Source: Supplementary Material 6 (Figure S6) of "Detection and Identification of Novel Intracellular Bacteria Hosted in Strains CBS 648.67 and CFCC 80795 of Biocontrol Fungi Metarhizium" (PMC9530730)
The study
The authors test whether two Metarhizium strains, CBS 648.67 (M. bibionidarum) and CFCC 80795 (M. anisopliae), contain bacteria inside their hyphae and conidia, using PCR, sequencing, fluorescence in situ hybridization (FISH) and electron microscopy.

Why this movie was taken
It is a time series accompanying the FISH experiments. Green is probe 16S, a 6-FAM-labelled oligonucleotide designed from a sequence amplified with universal bacterial 16S rRNA gene primers. The grey background appears to be a transmitted-light image. No blue DAPI (DNA) signal is visible in the frames supplied. The FISH protocol describes week-old cultures fixed in ethanol and treated with enzyme and acid before probing; whether this sample was handled identically is not stated. Imaging was by confocal microscopy. The caption does not give the strain or say whether hyphae or conidia are shown; the long, cross-walled cells look like a hypha. Single panel, 20 frames; frame interval not stated. Scale bar 2 µm.

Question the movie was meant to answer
Where is the probe 16S signal in the fungal cells, and does its pattern change over time?

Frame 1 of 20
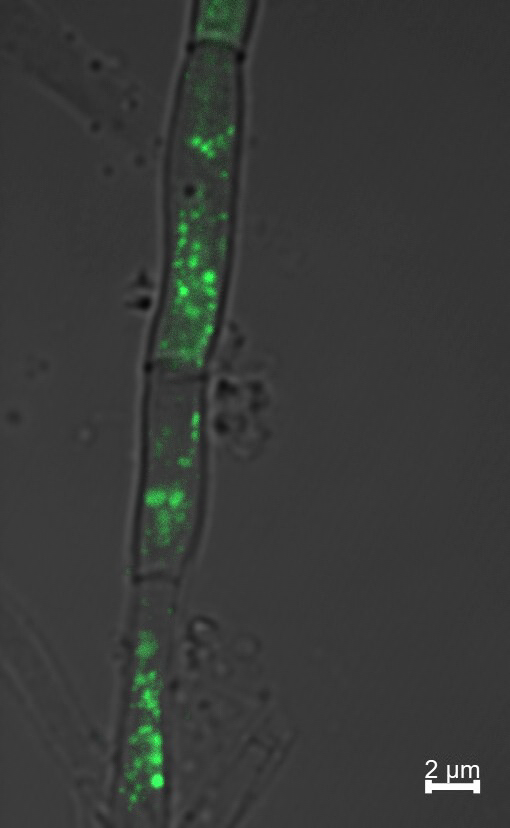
The hypha is a tube of walled cells divided by septa. In ascomycetes such as Metarhizium, each septum normally has a central pore that lets cytoplasm and small organelles pass and can be plugged by Woronin bodies (PMC5745230). Cells behind the tip usually hold nuclei, mitochondria, lipid droplets and large vacuoles. The experiment asks whether they also hold bacteria, using probe 16S to hybridize with bacterial ribosomal RNA, which is abundant in active bacteria.

At the start, probe signal lies inside the fungal walls, while the clumps of material outside are essentially unlabelled, which argues against indiscriminate sticking, although the display may cut off faint signal. The cell between the upper two complete septa, about 12 µm long, carries many separate puncta of roughly 0.3–0.5 µm. Most lie in its lower half, where diffuse signal rises toward the lower septum; a separate cluster sits nearer the upper one. The shorter cell below has fewer: small bodies along one wall, plus two larger ones about 0.6 by 0.5 µm above a dimmer cluster. The next cell is again densely spotted. Each cell therefore has its own load and arrangement.

These sizes would suit small bacteria, but mitochondria, lipid droplets or vacuolar contents binding probe or autofluorescing could look similar; fixed hyphae of other fungi autofluoresce under blue excitation (PMC9199388). Without visible DAPI, the frame cannot decide. Later movement would suggest unfixed contents or bodies loose in fluid.

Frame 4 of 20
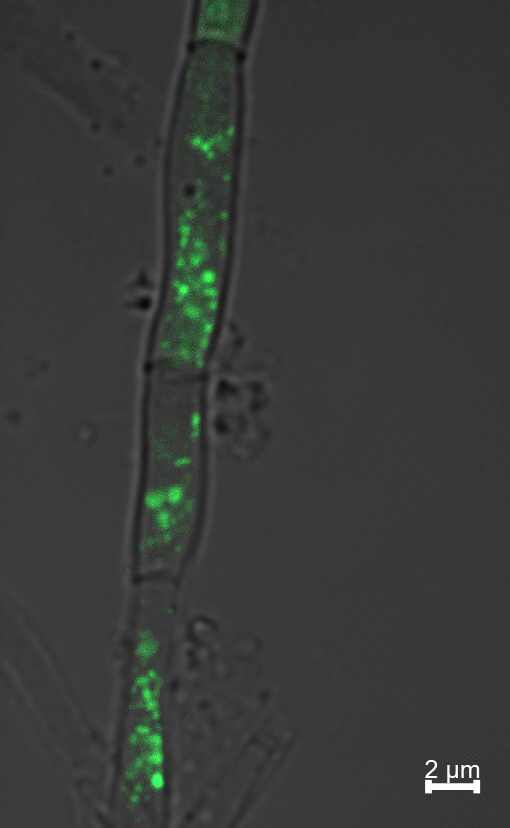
The labelled bodies in the short middle cell are loose enough to turn and shift, while most puncta in the longer cell above keep their places. One small body, about 0.5 µm long, shows this best: it lies lengthwise in frame 2, then crosswise with opposite tilts in frames 3 and 4, while shifting less than 0.2 µm. The two large bodies below also shift slightly against each other, and the dim cluster beneath them resolves into a brighter body with smaller ones around it, probably as material drifts through the focal plane.

Turning back and forth without net travel suits Brownian tumbling in fluid, perhaps a vacuole or thinned cytoplasm; motor-driven transport would more often carry a body along a track. The steadier puncta above are probably held in denser cytoplasm. Tumbling needs no living cell, so it does not show that the fungus or any bacteria are alive. The elongated shape fits a short rod bacterium, but also a mitochondrial fragment.

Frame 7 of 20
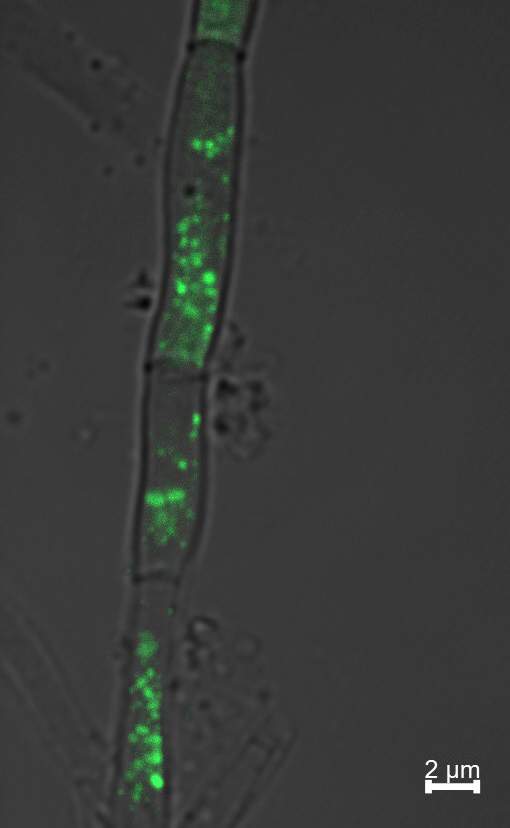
The small body in the middle cell keeps tumbling almost in place, now probably tipping into the third dimension. It lies crosswise in frames 4 and 5, shortens in frame 6, and is a compact spot about 0.3 µm wide by frame 7. It brightens by roughly a quarter as it shortens, which suits a short rod turning end-on better than one drifting out of focus, though a change of shape or a different body cannot be excluded.

The right-hand large body also reorients, from roughly upright to crosswise, so it too is probably elongated. Both large bodies measure about 0.6 by 0.4–0.5 µm. The body beneath them fades into a diffuse patch, probably by leaving the focal plane rather than losing probe.

The pair along the wall and most puncta in the longer cell hold position, apart from small rearrangements in its upper cluster and its mid-cell group. Mobility therefore varies locally, even within one cell. No labelled body visibly crosses a septum.

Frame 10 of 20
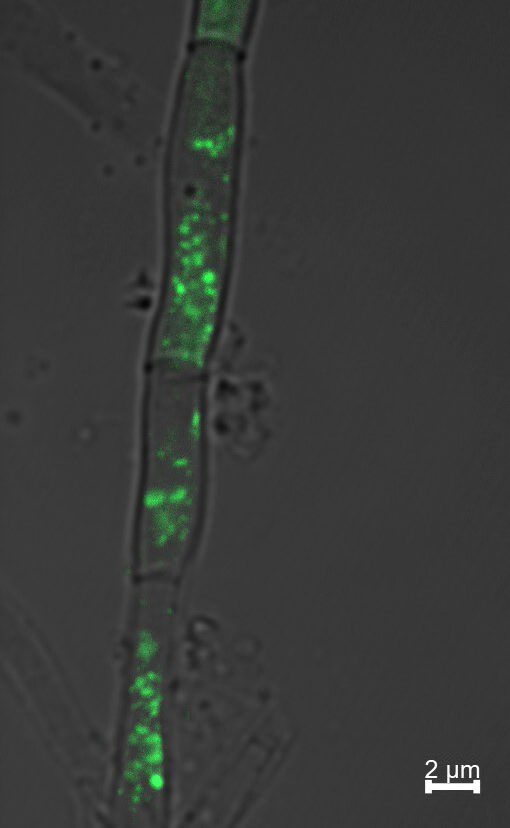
The small body in the middle cell reopens from a compact spot into a short rod, which strengthens the end-on reading of frame 7. It lengthens at a slant in frame 8 and lies crosswise by frame 10, about 0.4 by 0.25 µm, so it regains most of its earlier length. A rigid rod tumbling in fluid explains this more simply than a body that changes shape, and it still has not travelled far.

The right-hand large body tilts again and separates from its neighbour, their centres parting from about 0.7 to 0.85 µm in frame 10. The neighbour stays against the wall, looking nearly round in frame 9 and crosswise again in frame 10. Two small bodies in the cluster below now appear elongated, probably because they have turned or entered the focal plane. The pair along the opposite wall blends into one streak, probably because its dimmer member blurs, since the brighter one stays put.

The longer cell's puncta only jostle locally. This confined, directionless movement still fits Brownian motion, and rod shape alone cannot separate bacteria from mitochondrial fragments. No body visibly divides or crosses a septum.

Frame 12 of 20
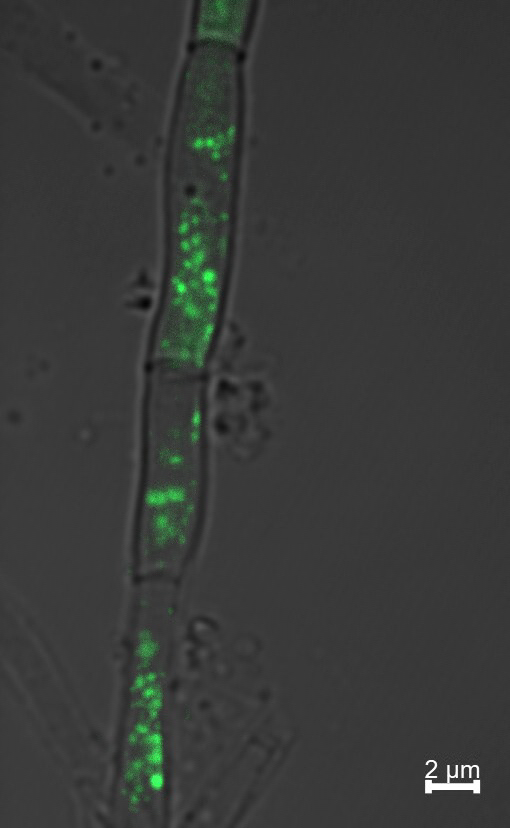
The two large bodies in the middle cell have drifted together. The right-hand one swings from a tilt to nearly crosswise in frame 11, and by frame 12 the pair forms an almost continuous bar about 1.3 µm long, still notched between them. In a still image this could pass for a dividing bacterium, but the sequence shows two separate bodies approaching. Blur can merge such close neighbours, so it does not show fusion or attachment.

The small body rounds up in frame 11 and is a short crosswise form again by frame 12, having moved only about 0.2 µm, as expected of continued tumbling. Below the pair, a compact body brightens out of the haze while an elongated neighbour blurs, probably through exchange across the focal plane. The wall-side streak separates again into two spots, so those bodies had only overlapped.

The longer cell's puncta largely keep their places, so the contrast in mobility between the two cells persists.

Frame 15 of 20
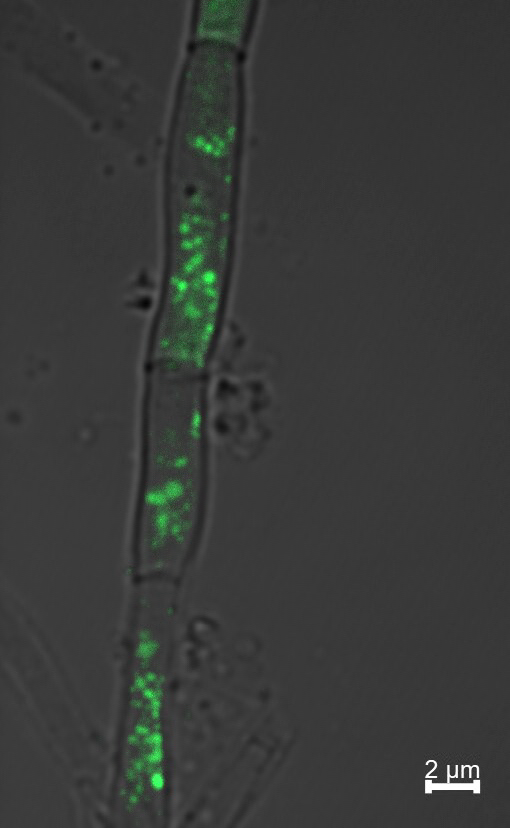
The two large bodies in the middle cell come out of line while still touching, which supports the reading of neighbours rather than one dividing cell. The right-hand one tilts in frame 13 and has shifted about 0.2 µm toward the upper septum by frame 15, swinging partly around its partner, which stays nearly crosswise against the wall. It now looks rounder, about 0.55 by 0.45 µm. An end-on rod should shrink to its short width, which this one does not clearly do: it may be tilted, flattened or irregular, or defocus may broaden it.

The small body swings from crosswise to nearly lengthwise by frame 14, then to a slant, again moving only about 0.2 µm, so tumbling continues. The wall-side pair blends once more around frame 14.

The longer cell's upper cluster regroups from a row into a tighter patch, and in its mid-cell group two spots that are separate in frame 13 close up into a single rod outline by frame 15. Its contents are loose there too, though the puncta nearer the lower septum stay put. That rod outline is therefore two neighbours, not one long rod. Passive jostling explains all this, and does not identify the bodies.

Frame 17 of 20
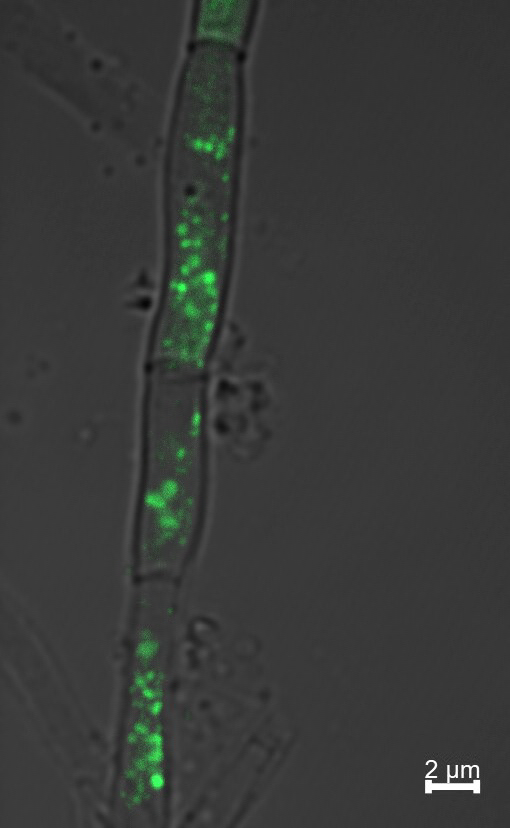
The bodies in the middle cell keep jostling in loose fluid. The small one swings from a slant to lengthwise and shifts about 0.2 µm toward the upper septum between frames 16 and 17. This is its largest recent step, but one step without a sustained direction still suits diffusion better than transport.

The partner against the wall pivots from crosswise to a slant, while its neighbour stays in contact and slides about 0.15 µm toward that wall, so the pair keeps turning about its point of contact. They might be loosely stuck together, or simply crowded. Below them, a lengthwise body gives way to an irregular patch, then to a crosswise body about 0.7 µm long; one body may have turned, or neighbours may have overlapped.

In the longer cell, the rod outline of frame 15 resolves again into two spots by frame 17. In isolation this could look like division, but these spots were separate before they closed up, so they are adjacent bodies drifting apart. The upper cluster there spreads back into a row. No body visibly crosses a septum.

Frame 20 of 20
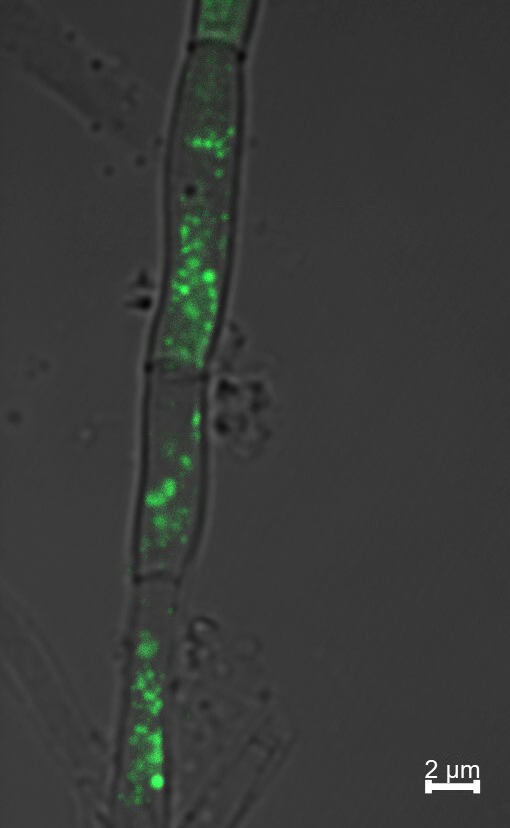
The bodies in the middle cell end the movie still jostling without direction. The small one dims into an irregular patch in frames 18 and 19, then returns by frame 20 as a brighter slanted form about 0.3 µm back from the upper septum, probably after dipping out of focus. That reverses its previous step, as diffusion predicts, though it could be a different body.

The rounded partner of the touching pair is clearly elongated again from frame 18, about 0.6 by 0.4 µm and nearly lengthwise, so its roundness was probably orientation or blur. The bar-like body below gives way to a rounder one with dimmer neighbours.

In the longer cell, the two spots from frame 17 merge into a rod outline in frame 18 and separate again, so they were neighbours rather than division products.

Probe signal stays within the walls, and each cell keeps its pattern while individual bodies rearrange. No body visibly crosses a septum. The movie shows loose, labelled contents, but cannot establish that they are bacteria or alive.

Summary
The hypha is a chain of walled cells divided by septa, and its probe 16S signal comes mainly from small bodies inside those cells. Throughout frames 1–20, the longer cell and the cell below the middle one hold many puncta, while the short middle cell holds fewer bodies, including two large ones about 0.6 µm long. These cell-level patterns persist while individual bodies rearrange. In the middle cell, one small body turns crosswise by frame 4, becomes compact in frame 7, is crosswise again by frame 12 and is slanted in frames 15 and 20, with little net travel. The two large bodies form a notched bar in frame 12, come out of line by frame 15 and still touch at an angle in frame 20. Most puncta in the longer cell only jostle, although its upper cluster and mid-cell group regroup; two neighbours there join into a rod outline by frame 15 and separate by frame 17. Brownian motion in compartments of differing fluidity probably explains this. The frame interval is unknown, so speeds cannot be given.

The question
The movie answers the descriptive question clearly within the imaged plane, but it leaves the bacterial identity of the signal open. Probe signal lies within the fungal walls, as discrete bodies and uneven diffuse signal, from frame 1 to frame 20; the material outside is essentially unlabelled here, although probe spots also lie outside the hyphae in two of the paper's z-stacks (Figures S2 and S4). Its fine pattern changes as bodies turn, shift and pass through focus (frames 1, 7, 12, 15 and 20), but its distribution among cells stays similar; total signal falls only about 8%, as mild bleaching would give. No body visibly crosses a septum or convincingly divides. Bacteria remain possible, but mitochondria, other granules or autofluorescence could look similar; fixed hyphae of other fungi autofluoresce under blue excitation (PMC9199388). Without visible DAPI or a control probe, these frames cannot decide, and motion does not establish life.

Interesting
First, mobility differs between and within cells. Tracked bodies typically shift about 0.08 µm per frame in the middle cell and 0.05 µm in the longer one, but the middle cell's wall-side pair is among the steadiest and the longer cell's upper and mid-cell groups are loose. The middle cell may contain a vacuole or thinned cytoplasm, or may have lost its structure during preparation. The difference is modest but consistent, and its cause is uncertain. Timed three-dimensional tracking in live and fixed hyphae, with vacuole and viability dyes, would test this.

Second, labelling changes abruptly at septa: diffuse signal is strong at the lower end of the longer cell and almost absent just across the septum, the cell above the upper septum has about three times the diffuse signal of the adjoining end of the longer cell, and body size and number differ among cells. Plugged pores, different cell states or uneven probe entry could explain this. I am confident of the pattern, less so of isolation. Woronin-body labelling, photobleaching recovery of a soluble live marker and a nonsense probe would help.

Third, the two large bodies look in contact in frames 12, 15 and 20 while the line joining them turns by about 30 degrees, their centres staying 0.6–0.7 µm apart. They could be adhering, tethered within a shared compartment or merely crowded; confidence is low. Faster volumetric imaging and correlative electron microscopy could reveal a link or enclosing membrane.

